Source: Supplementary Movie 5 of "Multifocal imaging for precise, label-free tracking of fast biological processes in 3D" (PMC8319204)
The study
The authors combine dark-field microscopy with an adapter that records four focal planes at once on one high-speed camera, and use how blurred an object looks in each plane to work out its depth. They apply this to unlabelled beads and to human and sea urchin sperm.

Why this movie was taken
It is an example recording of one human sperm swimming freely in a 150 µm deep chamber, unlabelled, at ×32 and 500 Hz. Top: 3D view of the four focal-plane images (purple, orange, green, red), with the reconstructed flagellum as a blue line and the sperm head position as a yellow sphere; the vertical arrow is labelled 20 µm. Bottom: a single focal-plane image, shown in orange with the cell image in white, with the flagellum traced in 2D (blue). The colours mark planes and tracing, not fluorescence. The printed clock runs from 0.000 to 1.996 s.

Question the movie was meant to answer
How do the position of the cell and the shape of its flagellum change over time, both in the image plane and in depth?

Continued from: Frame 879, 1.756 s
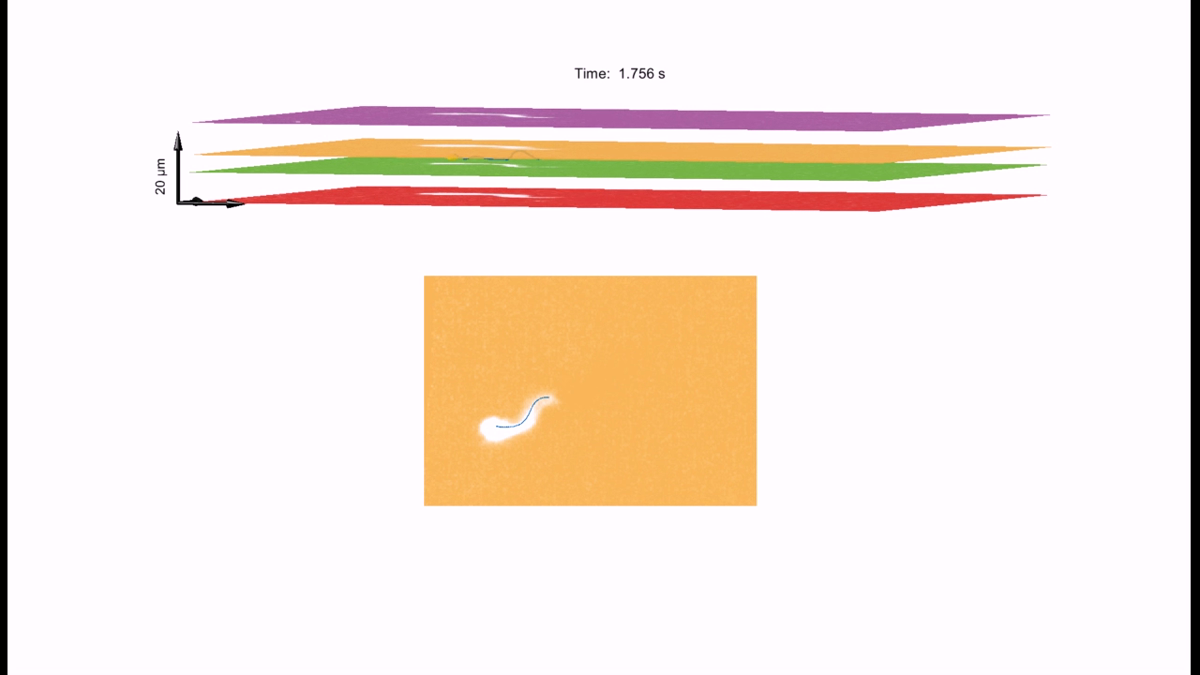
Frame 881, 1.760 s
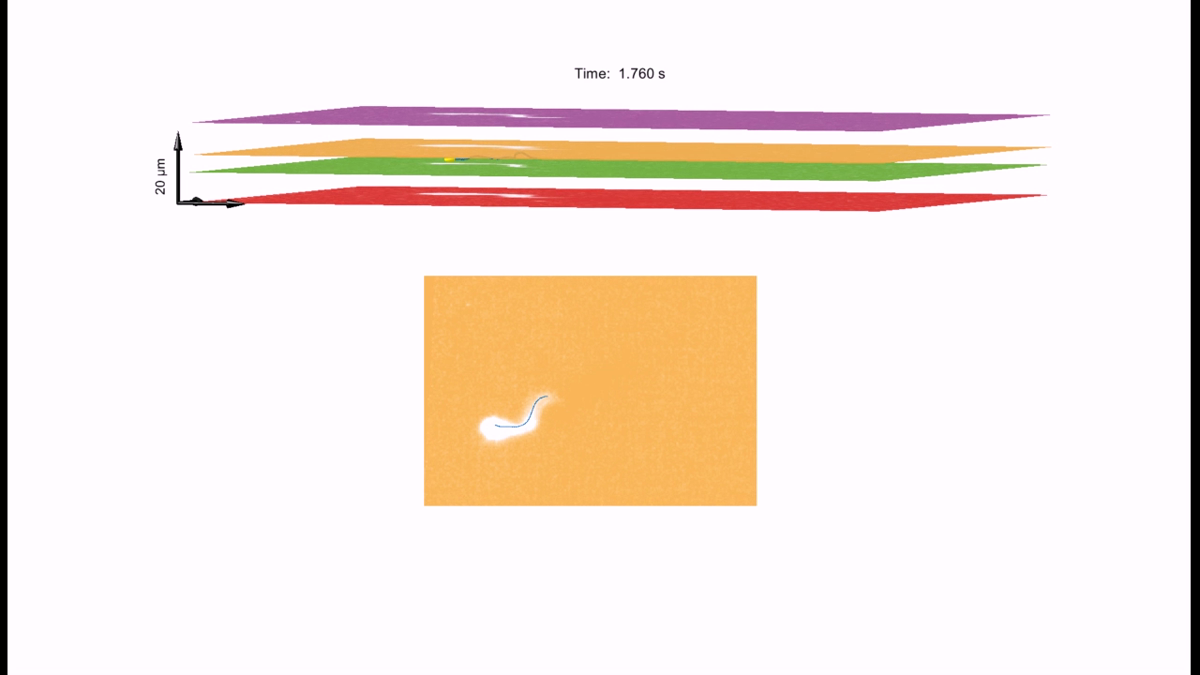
The sperm carries its main in-plane bend a little farther tailward and tightens it, probably because dynein-driven sliding is still building on one side of the axoneme as the active zone moves distally. Over 4 ms the crest shifts slightly toward mid-flagellum and the stretch beyond it turns more steeply sideways. The opposing bend near the tip moves closer to the end, so the flagellum keeps an S-shape with both bends travelling the same way. Their growth and exit continue the half-cycle that began after the hook at 1.728 s.

In depth, the distal arch becomes narrower and perhaps lower by less than 1 µm, while a low rise behind the head becomes slightly clearer. Some narrowing comes from the steeper in-plane bend viewed obliquely, and the rest is close to depth error, so this step does not establish a moving depth wave. The head may dip slightly but hardly advances, and rolling remains unresolved.

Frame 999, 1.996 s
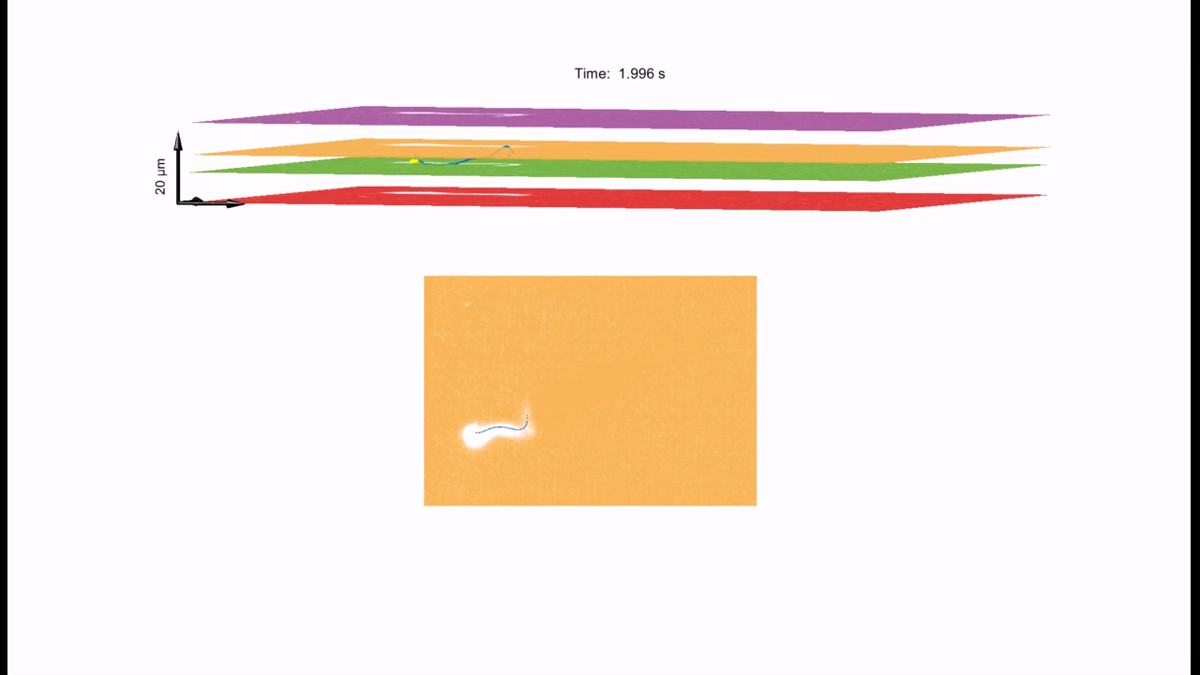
The sperm completes roughly two turns of its three-dimensional cycle and keeps swimming head first, gaining about a third of its traced flagellum's length. At 1.840 s the flagellum is nearly straight in plane but arches several micrometres in depth. By 1.880 s it has a sharp terminal hook, a shallow proximal depth trough and a distal rise that turns down again at the tip, and at 1.920 s a strong opposing proximal bend with an almost flat depth profile. The mid-flagellar depth arch is back at 1.956 s and the hook at 1.996 s. Bending thus passes repeatedly between the image plane and depth.

The cycle takes about 0.104–0.112 s here, shorter than just before, so it varies rather than slowing steadily. It need not be one beat. Through the movie the plane containing most of the flagellum's bending turns mainly one way, about six to nine times a second for the first 1.5 s and less clearly since, while the main bend direction circulates the other way. A cell rolling roughly once per cycle while its flagellum beats about twice, near 19 Hz, explains this simply. Human sperm held by the head so that they cannot roll beat at about 20 Hz (PMC5680276), and near surfaces they roll about 8 times a second (PMC8249298).

The head stays near the same depth, so this out-of-plane beat produces mainly lateral progress. The tracing does not show the head's orientation, so a twisted waveform locked to the cycle is not excluded.

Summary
Dynein-driven sliding of axonemal doublets, converted into tailward bends, propels this human sperm head first. Between 0.472 and 0.504 s, opposing bends run off the tip in turn and a depth trough travels tailward. From 1.024 to 1.048 s a bend grows as it travels, and from 1.508 to 1.580 s opposing bends succeed each other with a depth trough following. The beat does not stay in the image plane: when the flagellum looks nearly straight there (0.504 s), it undulates by several micrometres in depth. Its three-dimensional shapes recur about every 0.10–0.12 s. That cycle is probably not one beat. In-plane bends of unequal strength follow within it, the plane of bending turns mainly one way at about six to nine turns per second for the first 1.5 s, and the main bend direction circulates the other way. A cell rolling about once per cycle while beating about twice, near 19 Hz, fits all three. It also fits other work: human sperm prevented from rolling beat at about 20 Hz (PMC5680276), and human sperm near surfaces roll 7.8 ± 2.7 turns per second (PMC8249298). Over 2 s the head advances about three traced flagellum lengths at nearly constant depth, so bending out of the plane produces mainly lateral progress.

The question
The movie answers this clearly for the image plane and partly for depth. The head moves steadily along a nearly straight path (0.000, 0.504, 0.992, 1.508 and 1.996 s), bobbing by a few micrometres at most without sustained climbing. The flagellum alternates between S-shapes, near-straight forms and terminal hooks to either side. In depth it changes from a travelling trough and arch (0.504 s) to a distal rise (0.992 and 1.996 s) and a tall arch of about 5 µm (1.508 s). The oblique view shifts these heights by only about half a micrometre, but image planes hide parts of the trace, the dim tip sometimes escapes it and depth error is larger there. Rolling is the simplest reading of how the bending plane turns, but it is inferred, because head orientation is not shown and a twisted waveform locked to the cycle could look similar.

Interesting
1. The cycle varies: about 0.104 s for most of the first 1.2 s, 0.12 s or slightly more near 1.6 s, then 0.104 s again near 1.75 s. A change in beat frequency, rolling rate or both could do this. Confidence is high for the variation, low for its cause. Separate beat from roll in many cells, with and without manipulating ATP, calcium or cAMP.

2. Roll and beat appear nearly locked at about one turn per two beats, since the same three-dimensional shapes keep returning. If torque from the out-of-plane beat drives the roll, their rates should change together. Confidence is moderate for rolling, low for true locking. Track head orientation with flagellar curvature and torsion, and compare with head-tethered sperm, which cannot roll.

3. The path stays nearly straight although individual bends are strongly one-sided. Rolling could turn any steering bias through all directions and cancel it, as reported for mouse sperm, in which rolling lets an asymmetrical beat give a straight average path (PMC4354980). Confidence is high for the path, moderate for the mechanism. Compare measured paths with hydrodynamic predictions from the traced waveforms, and test whether suppressing rolling produces turning.

